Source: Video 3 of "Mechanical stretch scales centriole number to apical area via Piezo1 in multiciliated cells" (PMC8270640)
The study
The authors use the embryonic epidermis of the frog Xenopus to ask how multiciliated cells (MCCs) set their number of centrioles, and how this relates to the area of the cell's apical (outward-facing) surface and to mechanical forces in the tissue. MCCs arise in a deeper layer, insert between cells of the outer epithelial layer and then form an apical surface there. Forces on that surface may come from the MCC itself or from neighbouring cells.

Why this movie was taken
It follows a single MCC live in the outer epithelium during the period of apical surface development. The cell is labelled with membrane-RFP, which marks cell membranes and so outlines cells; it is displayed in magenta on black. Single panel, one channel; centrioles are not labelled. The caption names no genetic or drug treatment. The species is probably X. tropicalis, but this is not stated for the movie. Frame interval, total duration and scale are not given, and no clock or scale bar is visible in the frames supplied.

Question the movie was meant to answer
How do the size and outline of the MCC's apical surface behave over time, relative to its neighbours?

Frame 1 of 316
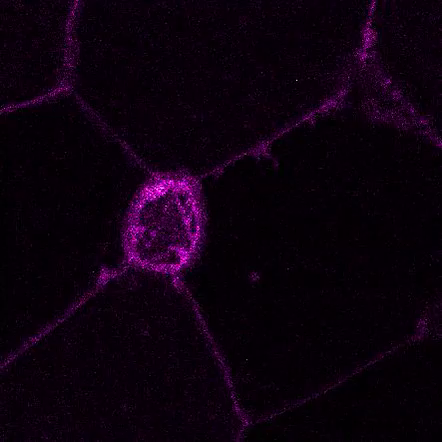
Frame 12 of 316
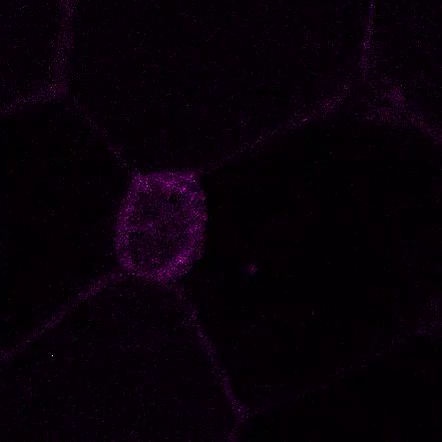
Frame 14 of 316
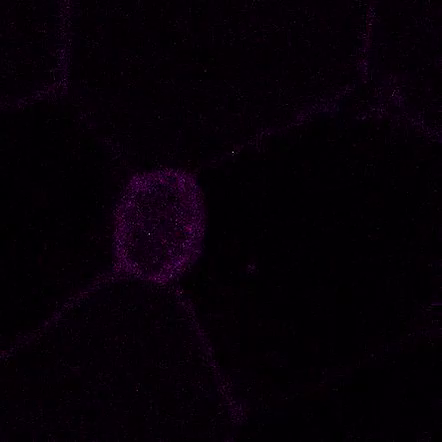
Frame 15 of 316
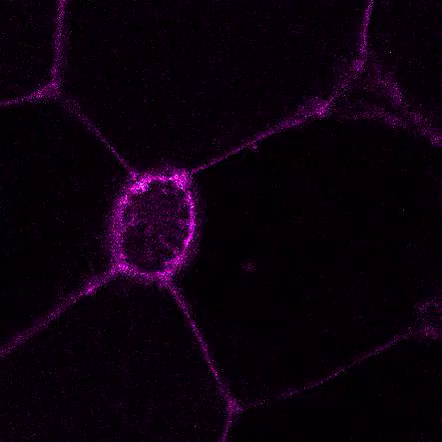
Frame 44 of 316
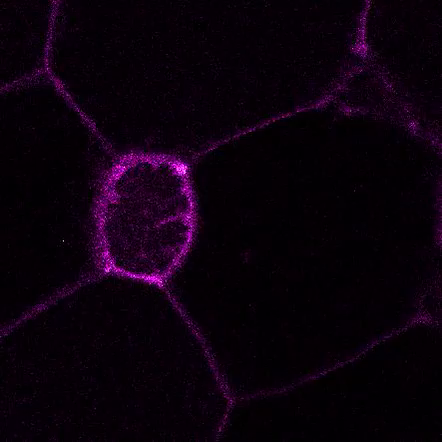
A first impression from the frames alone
The MCC changes from a bulging oval to a straight-sided polygon as its growth slows, suggesting a shift in force balance. Seen: in sharp views the MCC is a rounded oval with outward-bowed contacts (frames 1, 15, 44), an angular shape (75, 126), then a polygon with a straight side, a straight bottom contact and defined corners (208). The neighbour boundaries leaving its lower end are bowed at some early times (frames 28-44, 80-91) and look straighter at frame 208. The fastest growth comes while the cell is rounded. Inference: expansion may begin dominated by the MCC's own push or pressure, and later be shaped more by pull through neighbour junctions. That matters because the study asks where the force on the apical surface comes from. Loss of cortical stiffness in the MCC could give the same geometry.

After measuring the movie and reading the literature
Emerging frog cell goes from rounded to angular
In the one ciliated frog skin cell followed here, the outer surface first grows as a rounded oval and later becomes more angular, a change the source paper itself measures in this same cell and explains as pushing followed by pulling.

Force tests come first: none can be run. This movie has membrane outlines of one cell in one plane, and the three other movies opened follow no cell over time. What follows is shape in 1 of 1 cell; its cause is untested.

The multiciliated cell does become less round, but later and more patchily than the first reader described. I fitted its outline as four arcs meeting at the neighbour junctions, a method that recovered six of six synthetic shapes. The apical surface roughly triples by frame 209 and then levels off. Through most of that growth the thinness ratio stays near 0.90-0.93. It is about 0.89 at frames 202-230 and about 0.80 at the end. One of four contacts, the left, goes from clearly bowed to straight by frame 209. Right and top remain bowed, and the bottom was nearly straight early. The angular look at frame 75 coincides with a whole-field jump and is not lasting.

Neighbour boundaries give mixed evidence. Lower-right is straighter at 209 than at 34 by two methods. Lower-left is straighter by one and not by the other. Upper-left is variable, and upper-right becomes more bowed. The claim that neighbour boundaries straighten therefore holds firmly for one of four.

The interpretation is the paper's own. Figure 4b shows this same cell with ratios 0.93, 0.93 and 0.78, close to my values, and Figure 4c,d extends the trend to 122 cells. The text assigns early expansion to the cell's push and later expansion to neighbours' pull. Its perturbations fit: less-elongating embryos have smaller, rounder cells, and stretched explants larger, more angular ones. Figure 6f restates the model.

Several measurements limit that reading here. Most loss of roundness comes at nearly constant area, so pull is not seen adding area. The junction quadrilateral also becomes less compact late (0.734 to 0.668), so elongation, not just flattened sides, lowers the ratio. A fall in the cell's own push, or tilt, could give similar outlines.

The nearest opened paper is the source itself. Others describe cells pushing neighbours aside and actin-driven pushing. What remains new is the within-cell timing and the contact-by-contact detail, in one cell. The finding is real in outline, already reported, and of low interest.

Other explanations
1. Falling MCC push, pressure or cortical stiffness with neighbour tension unchanged. For: gives the same geometry, and roundness is lost as growth stops. Against: does not by itself explain rounder MCCs in beta-catenin morphants or lower TR in stretched caps. Untested here. About 25%.

2. Elongation or shear of the four junction positions rather than flattening of sides. For: TR of the straight quadrilateral falls from 0.734 (209) to 0.668 (306) while full TR falls 0.896 to 0.792, so it contributes substantially late. Against: left-side straightening at 67-209 occurs while quadrilateral TR is not falling. This is a description of the late change; tissue deformation could cause it. About 15%.

3. Focus, tilt or drift. For: repeated fades and the jump at 74-81, a thick out-of-focus wall early, late drift down the field. Against: left-side straightening is progressive across several refocusings, and the paper has the trend across 122 cells. About 10% for the whole trend; likely for frames 75-92.

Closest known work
Nearest: PMC8270640 (opened, the source). Same cell, same change, same interpretation. Left as new: only the timing within this cell and the contact-by-contact detail, n = 1.

PMC9616887 (opened in passages): MCCs push neighbours aside while expanding apically, neighbours' junctions pull on vertices, laser recoil of epithelial junctions. Differs: insertion site and vertex stiffness; no MCC outline over time in the passages read.

PMC12274442 (opened in passages): MCC emergence by actin-generated 2D pushing. Differs: no round-to-polygon result in the passages read.

Sedzinski et al. 2016: not found by search and not opened; the source cites it for early push and later neighbour pull.

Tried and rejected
Polar ridge tracing on all frames rounds corners and fails after about 285; it is used only for the early trend. Its TR (0.94-0.96 early) is higher than the arc fit because of that rounding. Minimal-path tracing is diverted by signal inside the cell; its MCC outline is not used, its neighbour paths are reported as a second method. Outer-edge tracing cuts the right side in several frames and misread a large synthetic ellipse (TR 0.84); only its left-contact result is used. The first arc fit was unstable on the left side at 264 and 283; repeated with a limit on inward bow, where 276 and 283 are still imprecise. My earlier statements that lower-left shows no straightening, and that only lower boundaries were measured, are withdrawn: the methods disagree on lower-left, and all four are now measured.

